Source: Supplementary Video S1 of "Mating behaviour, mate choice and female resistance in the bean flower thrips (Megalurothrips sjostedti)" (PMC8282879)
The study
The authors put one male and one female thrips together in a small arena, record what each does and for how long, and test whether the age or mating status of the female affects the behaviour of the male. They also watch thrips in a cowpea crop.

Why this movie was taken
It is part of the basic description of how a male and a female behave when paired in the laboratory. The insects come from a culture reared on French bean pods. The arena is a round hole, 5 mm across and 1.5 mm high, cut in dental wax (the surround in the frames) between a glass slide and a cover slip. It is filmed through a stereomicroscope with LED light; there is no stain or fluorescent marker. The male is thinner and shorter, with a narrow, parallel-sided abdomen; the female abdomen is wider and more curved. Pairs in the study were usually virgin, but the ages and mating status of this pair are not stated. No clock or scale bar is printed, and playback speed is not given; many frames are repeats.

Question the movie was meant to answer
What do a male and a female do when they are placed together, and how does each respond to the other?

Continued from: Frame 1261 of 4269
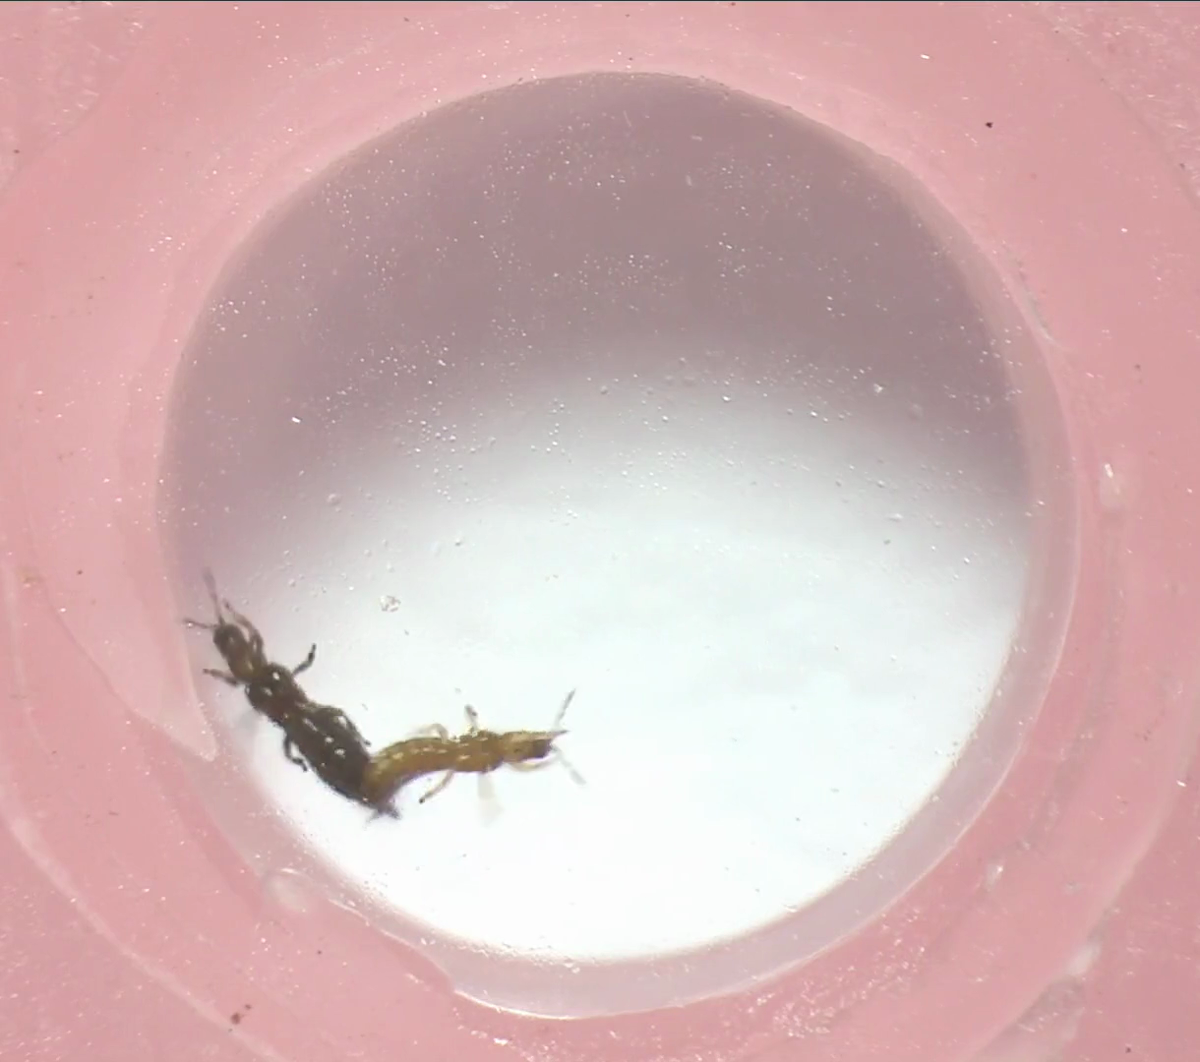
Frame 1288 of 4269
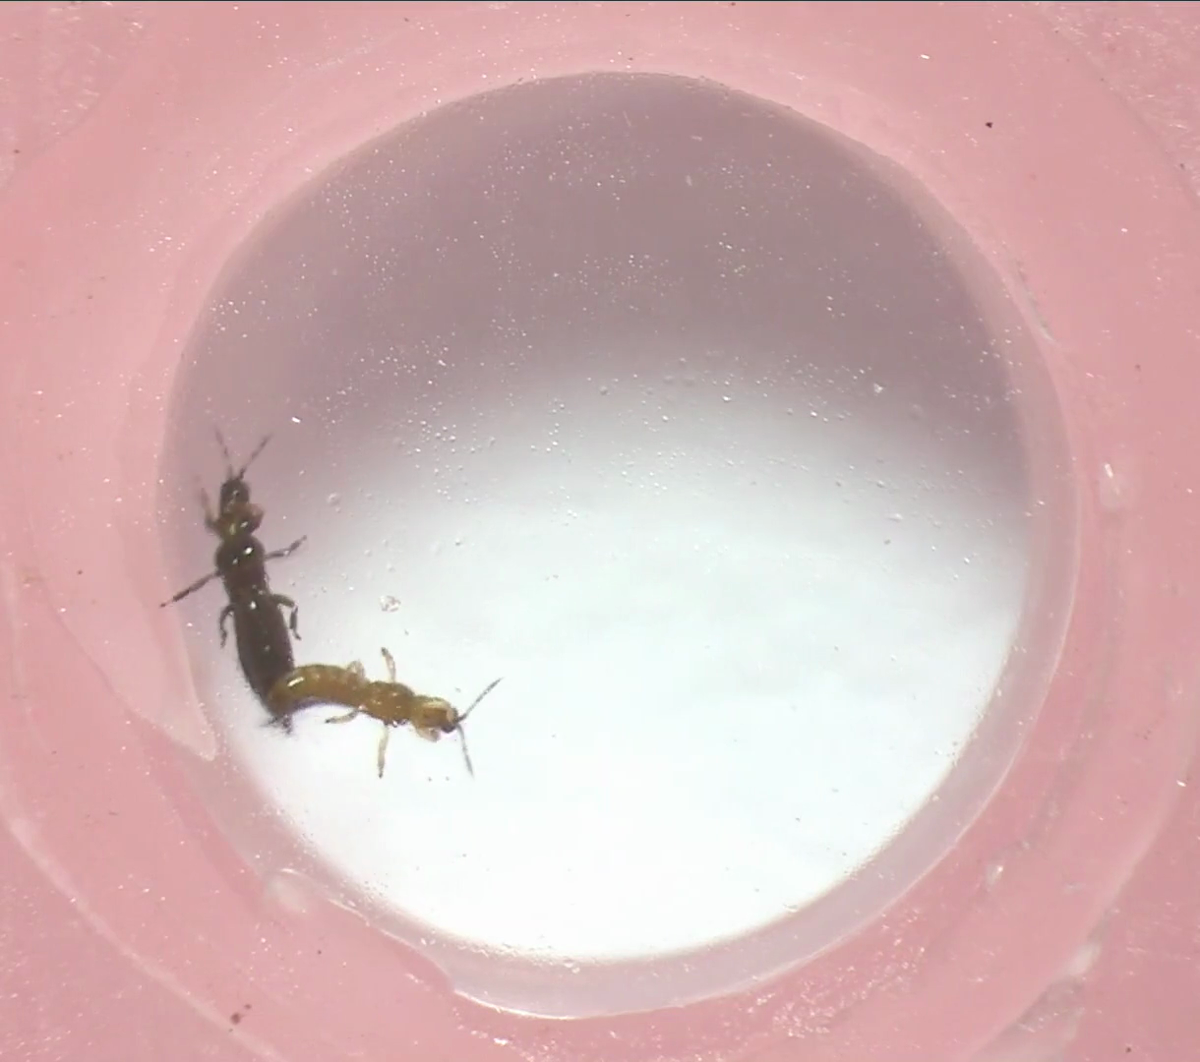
The female goes on walking while coupled, turning from facing the wall to following it; her head advances about 0.8 mm by the arena's width. Her legs change position from view to view as in stepping, one middle leg ends stretched out to the wax side, and she slows toward the end. This fits the wall-seeking suggested earlier.

The male is drawn tail-first after her. His feet do not stay at fixed points on the glass but shift along with his body, and after the blurred leg movement at the start a hind leg alternately stretches and folds. He could be stepping backward or sliding with some corrections; the views are too far apart to say which. Either way he does not hold her back noticeably, so active resistance gets little support.

Both bodies swing the same way and keep a wide angle at the joint. His arched abdomen probably transmits her turn as well as her pull, and the genital link still holds. I see no abdominal flicking, but sperm transfer remains invisible.

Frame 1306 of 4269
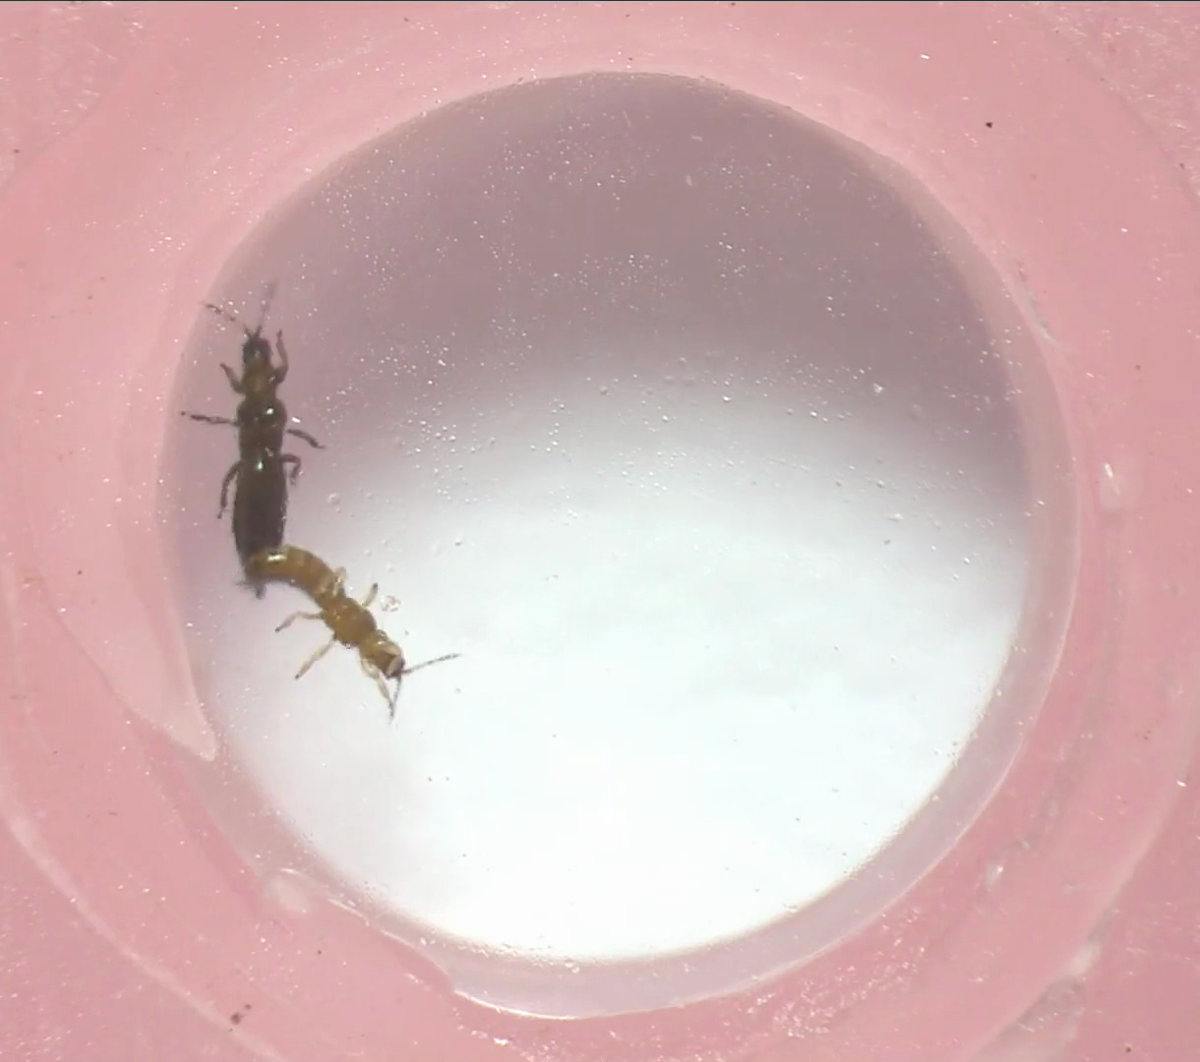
The female keeps walking along the wall and draws the coupled male after her, advancing about 0.8 mm before nearly stopping at the end. Her middle legs change places: the wall-side one swings forward and out while the opposite one moves back, as in stepping. One antenna ends angled toward the rim, which fits wall-following, probably guided partly by touch.

The male now trails more nearly in line with her. His abdominal end travels about as far as she does, but his head moves only about half that distance, so his body swings round and the angle at the joint opens. A load pulled from its tail, with some drag on the glass, would behave this way, so the wide angle is not fixed by the coupling.

He is not inert. A hind leg stretches back toward her and then bends again, as a backward step would need, though this could also be dragging. His forelegs shift around his head, and one ends stretched alongside an antenna. This could be grooming or reaching for a foothold. The genital link holds.

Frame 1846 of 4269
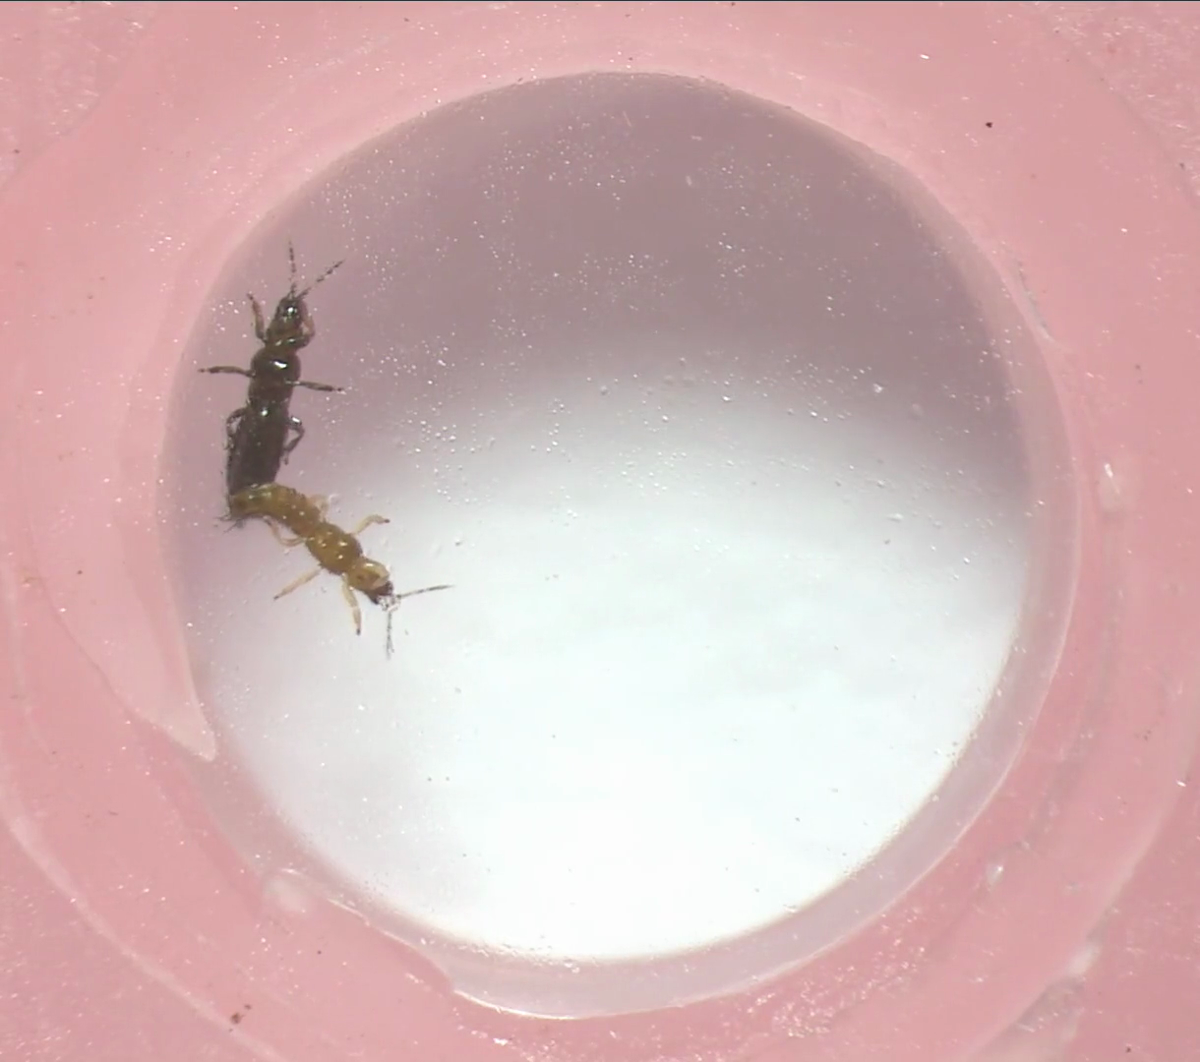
The pair returns to quiet copulation after one last short advance. Early in the interval the female moves roughly a third of a millimetre farther along the wall, angling her head slightly away from it, and the male is drawn after her. She then stops: her middle legs stay braced out to both sides and her hind legs stay close to her abdomen. This repeats the earlier pattern of brief walking followed by rest, and again fits tolerance better than continued rejection.

The male's abdomen is less steeply arched than before, yet its tip stays fixed at her tail end. The foreleg he held beside an antenna has moved back, so that movement was brief. Afterwards his head and forebody shift only slightly toward her side, with no clear stepping.

Such stillness probably keeps the genital alignment steady and would suit sperm transfer, but pumping and transfer remain invisible. Her abdomen looks slightly shorter, which could be tilt, overlap with his body or telescoping of its segments.

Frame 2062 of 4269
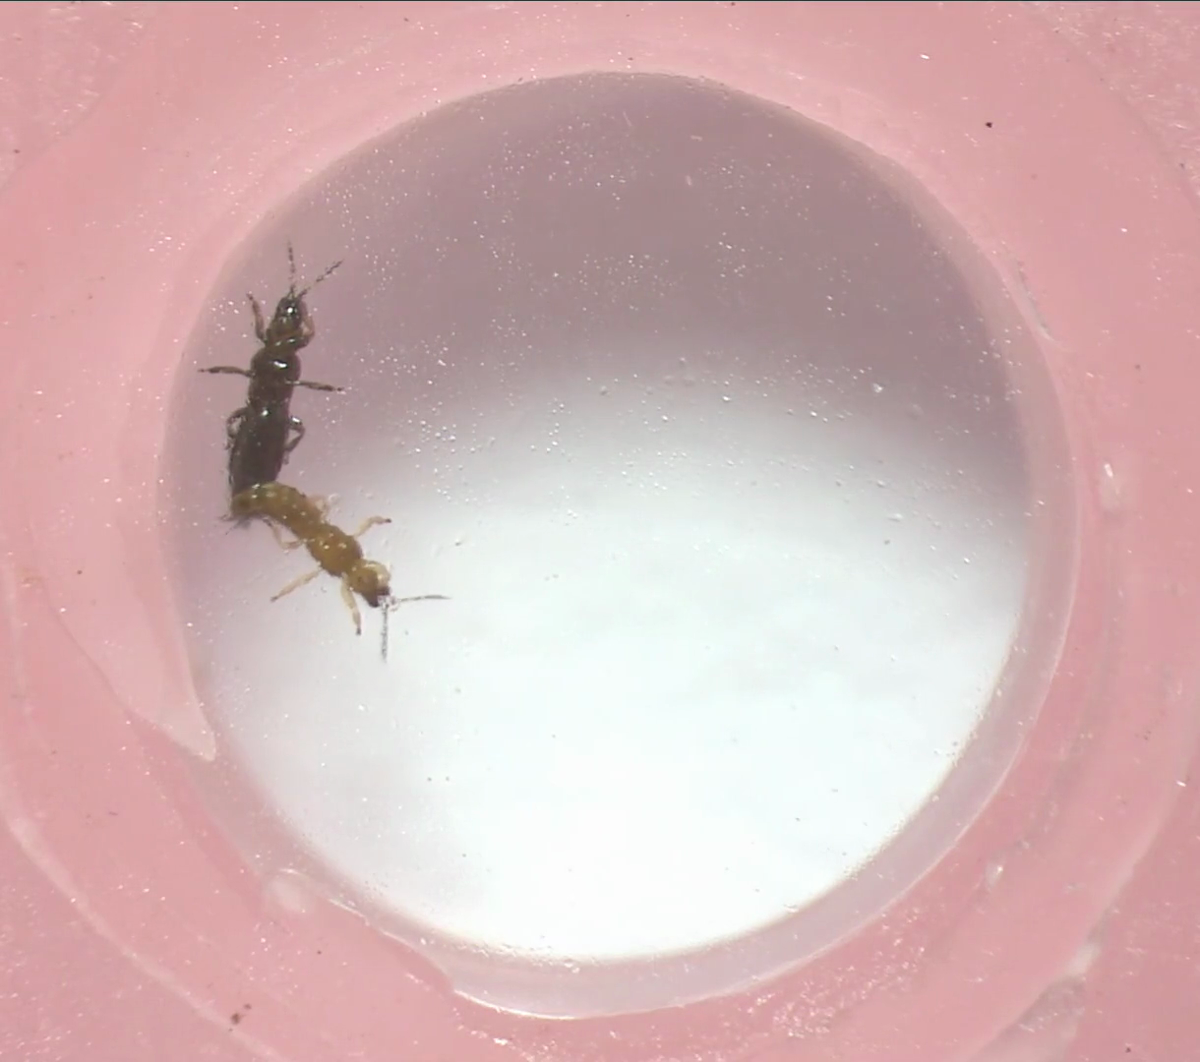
The pair remains in quiet copulation, with the genital link holding and neither partner walking. The female keeps the same braced stance and antennal pose throughout, with no visible abdominal flicking, so she is neither towing him nor visibly trying to dislodge him.

The male is almost motionless until the end, when his head and forebody shift slightly, by about 0.05 mm, and his abdomen seems to roll or bend a little near the joint. His splayed legs barely move, so this is probably a small postural adjustment or body twist rather than stepping or an attempt to uncouple. It could also accompany muscular activity during mating, but one small shift shows no pumping rhythm, and sperm transfer remains unseen.

This supports the earlier reading of tolerance. Repeated frames may exaggerate the stillness, so the length of this rest cannot be judged.

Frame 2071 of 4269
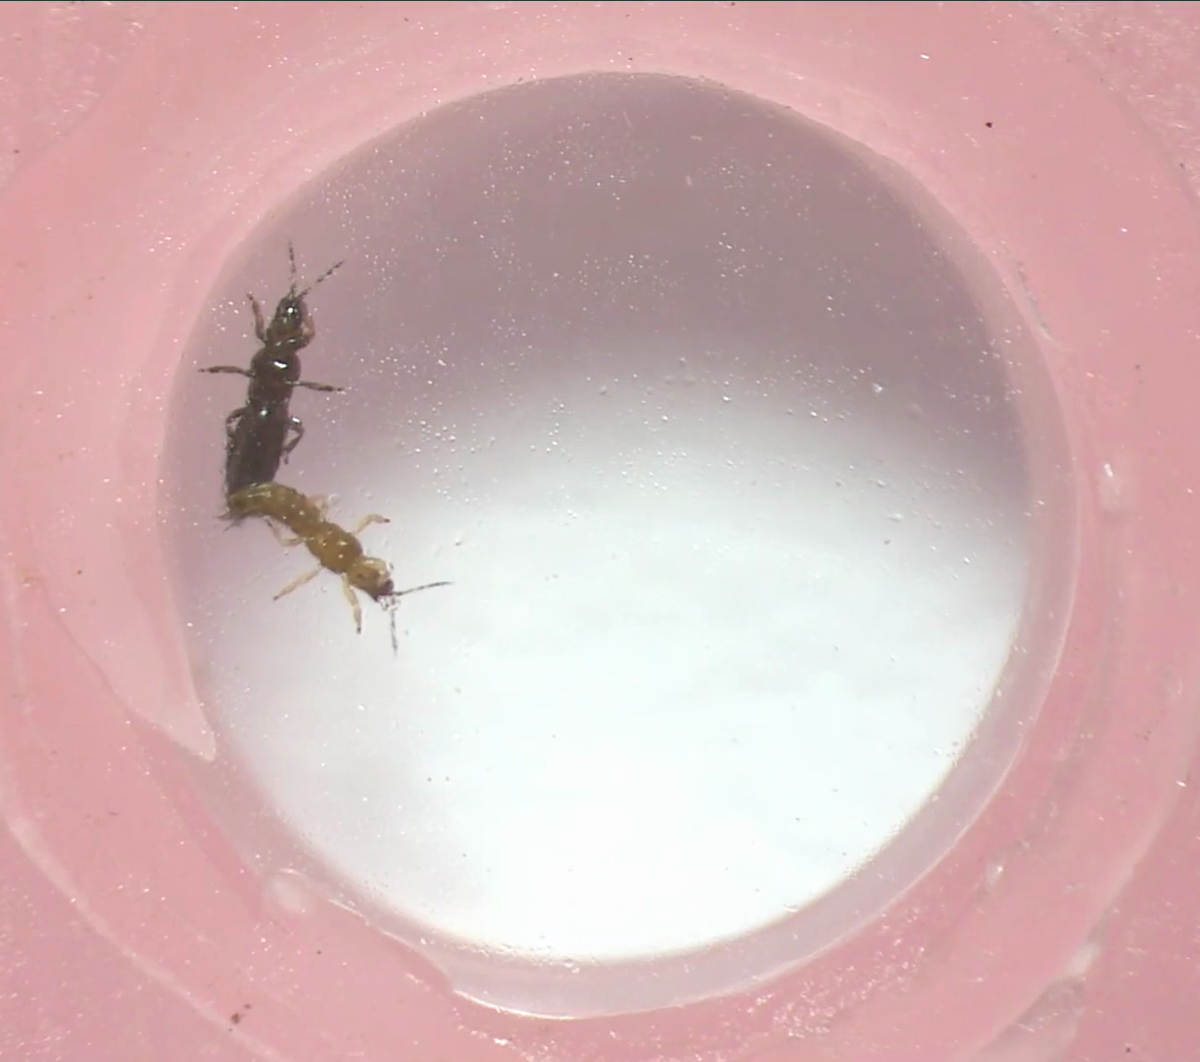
The coupled pair makes a small adjustment centred on the genital joint, and the link holds. The female's abdominal end swings about 0.03 to 0.04 mm toward the wall, while her head and planted feet stay almost where they were. This is probably a slight sideways bend of her abdomen, rather than towing or the large flick of a rejecting female. The male's abdominal tip moves with hers.

His head turns slightly toward her side and both antennae swing the same way, while his splayed legs hardly move. This continues the small body twist seen in the last interval, so his trunk muscles are probably active even though he is not stepping. Either partner could have started the shift: her abdomen may have pushed the joint, or his twisting abdomen may have pulled hers. It could be genital realignment or an early attempt to loosen the coupling, but a single shift shows neither a pumping rhythm nor the start of separation.

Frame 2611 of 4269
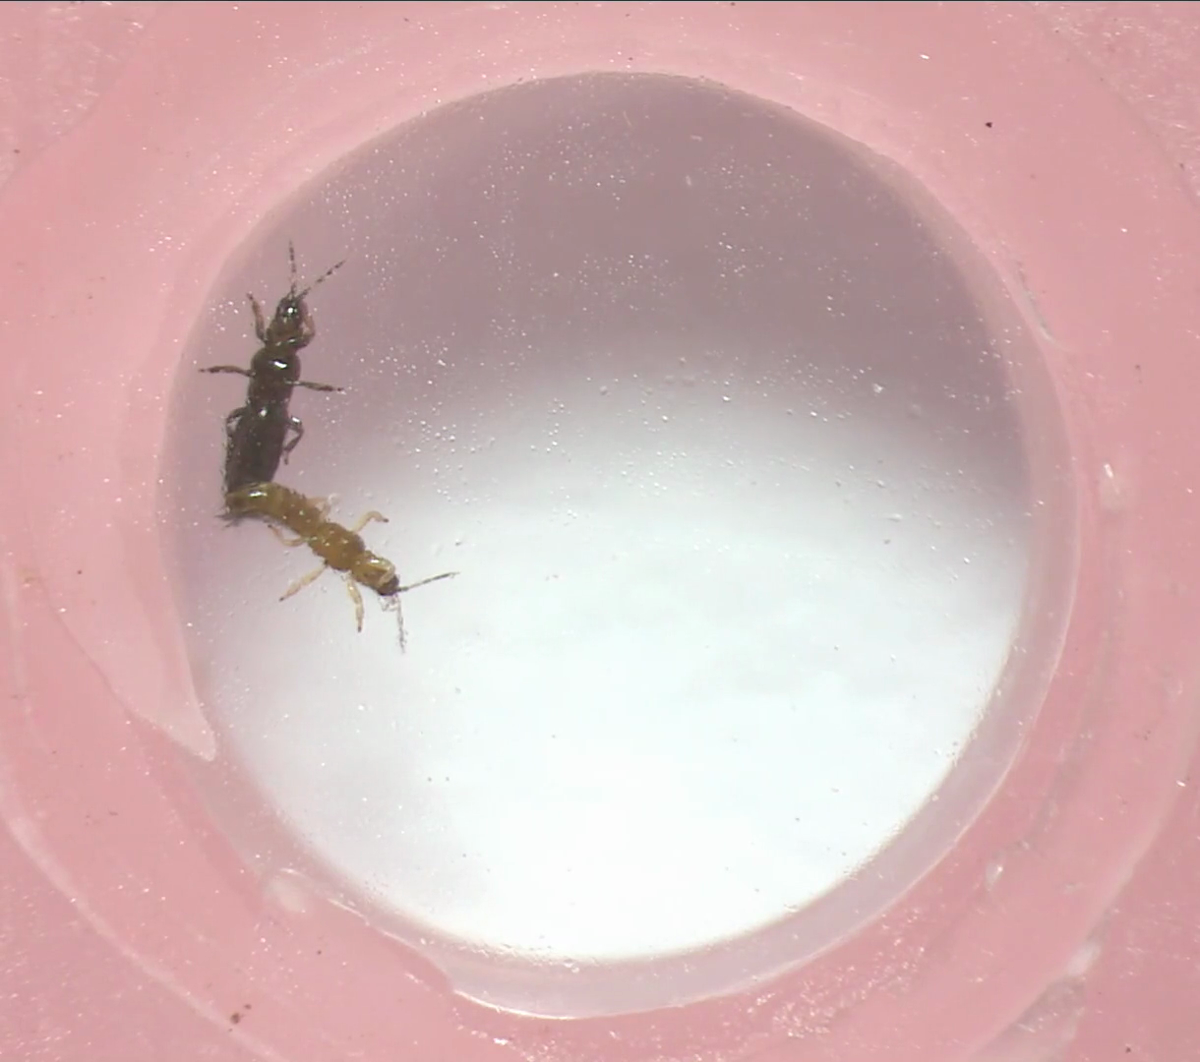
The pair settles back into quiet copulation, and the genital link holds. The small adjustment at the joint did not lead to separation, so it was more likely a realignment or passing body movement than the start of uncoupling.

The male makes one more slight movement early on: his head, antennae and nearest legs shift by roughly 0.04 mm, while his abdominal tip stays fixed at the joint. His abdomen then looks a little straighter and its segments more distinct, which may reflect a small roll or change in muscle tone. He barely moves afterwards.

The female keeps her feet, head and antennae in place throughout, with no visible flicking or towing. Her immobility continues to fit tolerance and would spare the coupling from pulling, but it does not show that sperm is passing. No repeated abdominal pumping is visible, though sparse views and repeated frames could miss it.

